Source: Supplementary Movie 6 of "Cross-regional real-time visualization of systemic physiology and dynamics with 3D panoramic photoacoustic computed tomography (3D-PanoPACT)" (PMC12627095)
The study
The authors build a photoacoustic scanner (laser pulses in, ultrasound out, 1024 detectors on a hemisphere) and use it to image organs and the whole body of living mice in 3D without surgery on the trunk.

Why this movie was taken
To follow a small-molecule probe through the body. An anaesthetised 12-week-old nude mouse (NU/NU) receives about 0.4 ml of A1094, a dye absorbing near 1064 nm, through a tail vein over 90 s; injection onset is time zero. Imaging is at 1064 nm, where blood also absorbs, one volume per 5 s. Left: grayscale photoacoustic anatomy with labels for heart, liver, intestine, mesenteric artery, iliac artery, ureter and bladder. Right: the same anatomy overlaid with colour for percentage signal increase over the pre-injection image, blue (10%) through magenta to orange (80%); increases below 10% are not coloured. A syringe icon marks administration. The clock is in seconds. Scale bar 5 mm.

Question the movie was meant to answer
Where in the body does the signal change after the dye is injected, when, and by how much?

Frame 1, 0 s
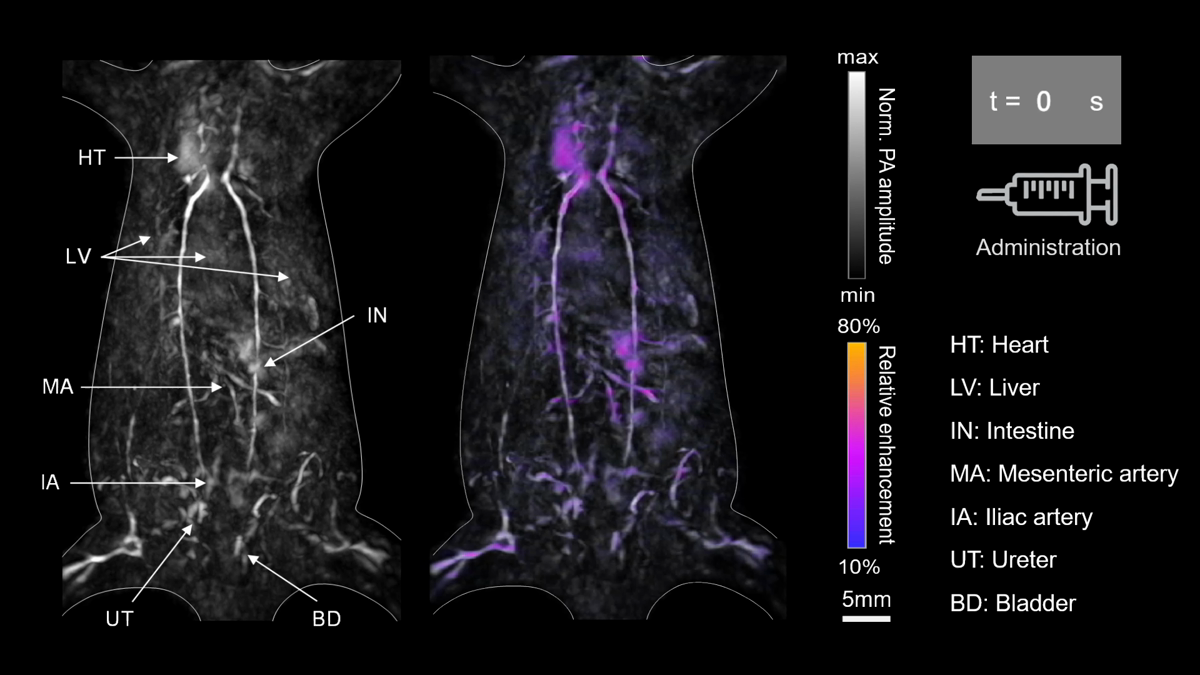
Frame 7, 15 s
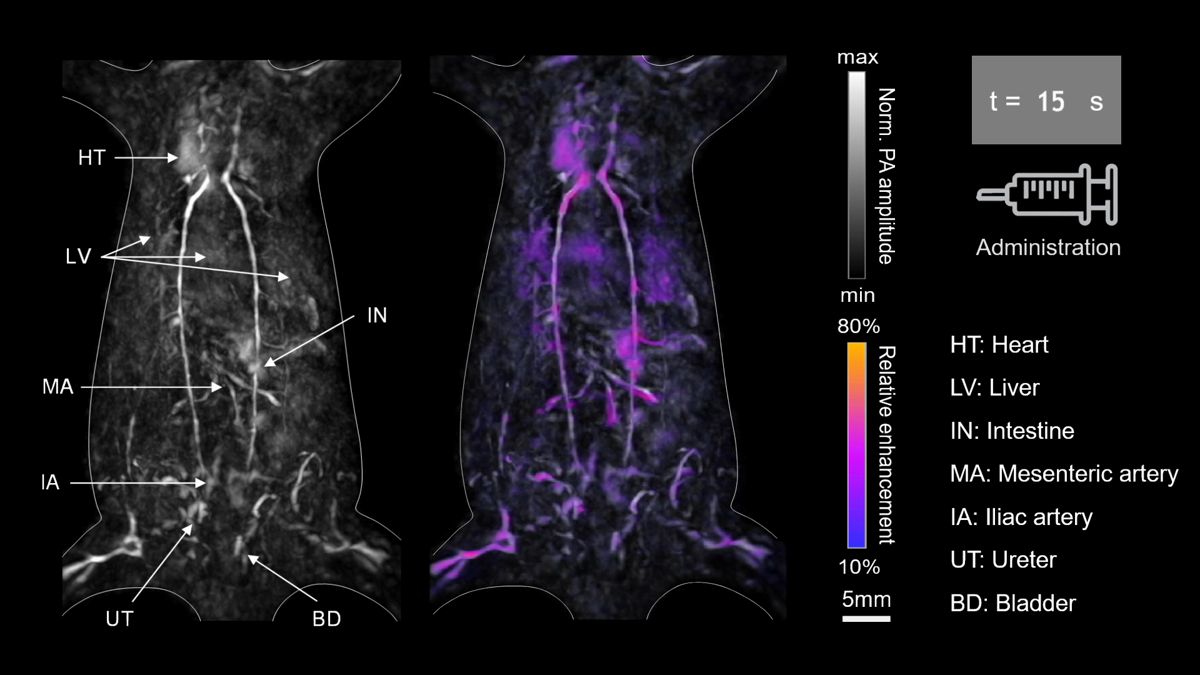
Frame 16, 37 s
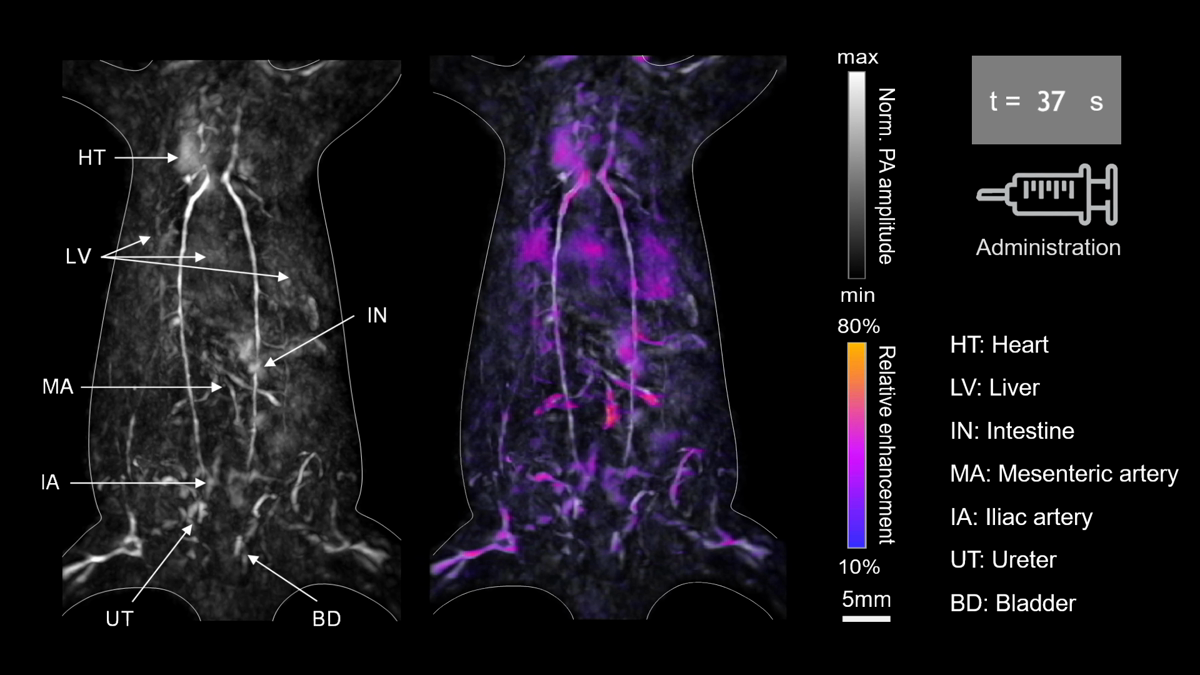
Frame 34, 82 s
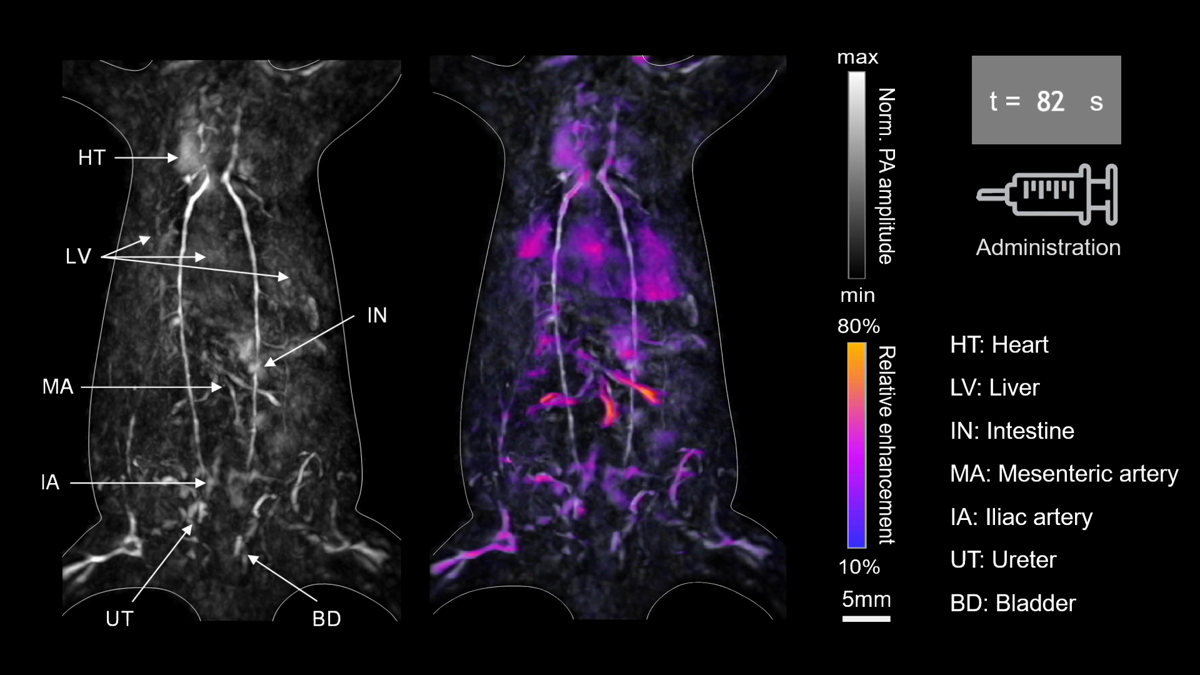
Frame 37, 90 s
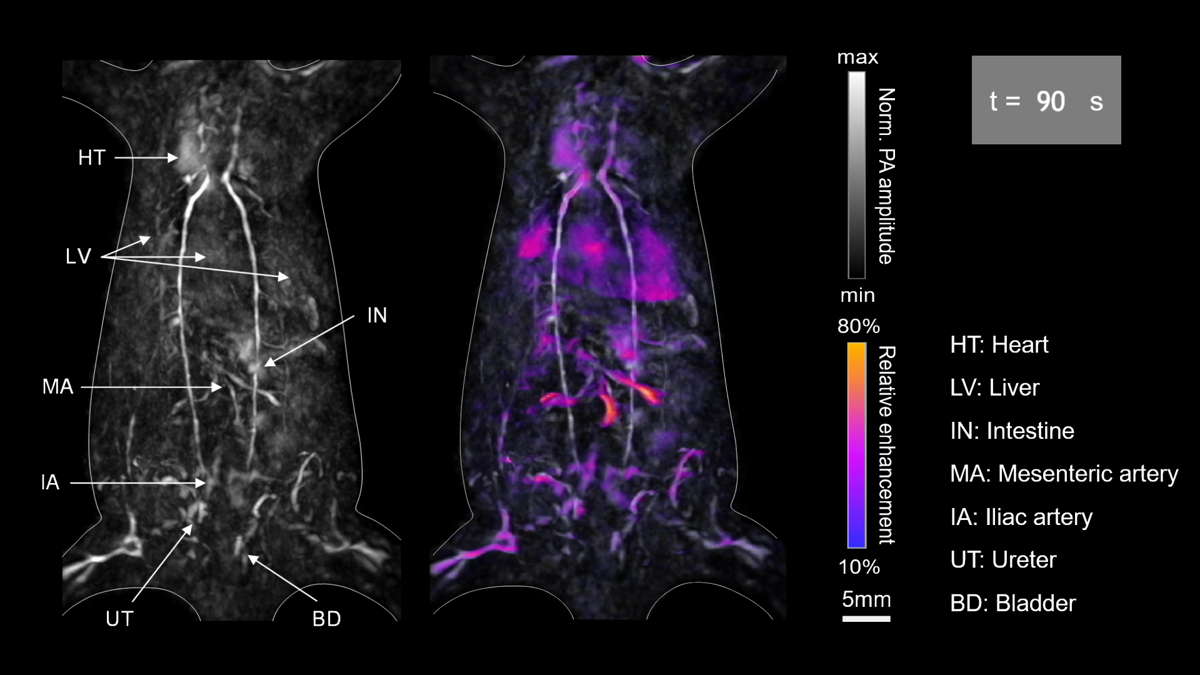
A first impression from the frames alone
Heart enhancement is present at time zero and stays flat through a 90 s infusion and the following six minutes. The heart reads about 31–36% (estimated from the colour scale) at 0 s, during infusion, at its end and at 447 s, while liver and bladder rise severalfold. Known physiology predicts that a 90 s infusion should ramp blood dye up, then let it fall as organs take it up. Inference: part of the heart signal may be an offset against the baseline image, such as altered heart rate or filling, motion, or dye delivered before the nominal zero. Alternatively, rising dye could be offset by haemodilution from the roughly 0.4 ml load, or by loss of light in deeper tissue. All blood-versus-tissue reasoning depends on which it is, so the flat heart may not report plasma dye.

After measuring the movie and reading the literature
Heart colour in dye movie is an offset
In this one movie of one mouse the heart is coloured as about 30% brighter from the first frame and hardly changes, while the paper's own plot has the heart starting at zero, peaking near 14% at two minutes and then falling, so the heart colour should not be read as the amount of dye in blood.

The tests that would settle the cause were not possible: raw and pre-injection volumes, a saline control and other animals were unavailable. What follows rests on one movie of one mouse.

Dye infused into a tail vein over 90 s should build up in blood and then fall as liver and kidney remove it. The heart, largely a pool of blood, should follow. Here it does not. Its decoded colour is 30.1% at clock zero, 29.9% late in the infusion, 29.6% at 110-130 s and 30.6% at 400-448 s. Of 13 regions measured alike, it is the only one that gains under 10 points by 120 s; the other 12 gain 10 to 29. The right liver lobe rises from 13% to 56%. The first reader's observation is confirmed, at a slightly lower value.

The paper already plots a different heart: from zero to about 14% near 120 s, then down to about 10%, supported by a high-resolution reconstruction. By the stated formula, with changes below 10% blanked, that heart should be blue at most. Yet the paper's maps at 10, 60 and 500 s show it purple, as do the earlier figure and a movie screenshot in the review file. By eye, the movie's 0 s frame matches the figure's 10 s panel, so the clock may be shifted, but the rise expected afterwards is missing (+1.1 points mean, +0.2 median).

A true plasma plateau is unlikely: with linear clearance a level reached almost at once must vanish after infusion ends, and none of four simulated cases stayed flat. Haemodilution or light loss alone cannot create a value at onset.

I am about 90% confident that this heart colour does not report plasma dye over time. The cause is untested. An offset in display, reference or normalisation is my best guess (about 70%): inside the heart, the value keeps the baseline brightness pattern throughout (Spearman about 0.7). Against a body-wide brightness effect, the relation by hue is only 0.40, falling to 0.17, only 3 of 13 regions start at 10% or more, and the heart is about twice brightness-matched tissue. That concentration in the heart leaves room for a real baseline step (about 15%); dye arriving before nominal zero is about 8%.

Earlier work shows ICG rising from baseline in the mouse heart and A1094 measured against 600 pre-injection frames. What is left is a caution about this overlay, not biology.

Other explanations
1. Real baseline step in the heart between reference and first volumes (rate, filling, posture, registration): about 15%, raised because the offset is largest in the heart (3 of 13 ROIs at 10% or more). Against: the plotted curve starts at zero, but it may use a different reference; and a real step plus the plotted +12 points of dye should still rise, which is not seen.
2. Dye delivered before nominal zero, as the whole cause: about 8%. For: the first coloured regions are heart, a chest artery and the intestine patch, and 12 of 13 ROIs then rise. Against: heart does not rise with them through the infusion.
3. True plasma plateau: <3%. With linear clearance, a plateau within 10 s means the signal disappears soon after 90 s; 0 of 4 simulated clearance cases were flat from 10 to 447 s. Only 4 cases, no recirculation or saturable clearance.
4. Rising dye cancelled by haemodilution or fluence loss, alone: <3%; it cannot create a value at onset. Not tested: it could help hide a later rise on top of an offset.
5. Codec, clipping or grey blending: <3%; mid-scale hue, liver control works.

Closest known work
Nearest: the source, PMC12627095 (opened): its own heart curve disagrees with its overlay. Left as new: only that mismatch, in one movie; no biology.
- PMC11528052 (passages opened): A1094 at 1064 nm in aorta, portal vein, liver, kidney. Same dye and differential readout; differs in a 600-frame averaged pre-injection baseline, breathing outliers filtered, fluence modelled. No heart match found.
- PMC4486932 (passages opened): ICG bolus in mouse heart rises from a baseline image, right then left ventricle; heartbeat and breathing fluctuations exceed laser variation. Same organ; shows the expected rise.
- PMC9535324 (passages opened): another NIR-II dye; sampled plasma falls over hours.
- PMC5909364 (passages opened): ICG with 1 min pre-contrast imaging; no heart result found.
- PMC6469237 (keyword search only, no match).
- PMC3266258, PMC6062167, PMC11568778: search hits only, not opened.

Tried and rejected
- Heart ROI and cut-off (3 x 3): all flat.
- Subtracting the frame-1 value to recover the plotted rise: +1.1 mean, +0.2 median.
- Frozen frames: rejected.
- Offset tied to brightness across the whole body: weakened. Hue-based Spearman only 0.40 falling to 0.17; 12% of bright non-heart pixels uncoloured and 31% under 15% at frame 1; 10 of 13 ROIs under 10% at t0; heart about twice matched tissue.
- Movie 5 as a dye-free heart control: rotating view, no amplitude trace taken.
- Mesenteric box means: unreliable late, as colour or vessels move out.

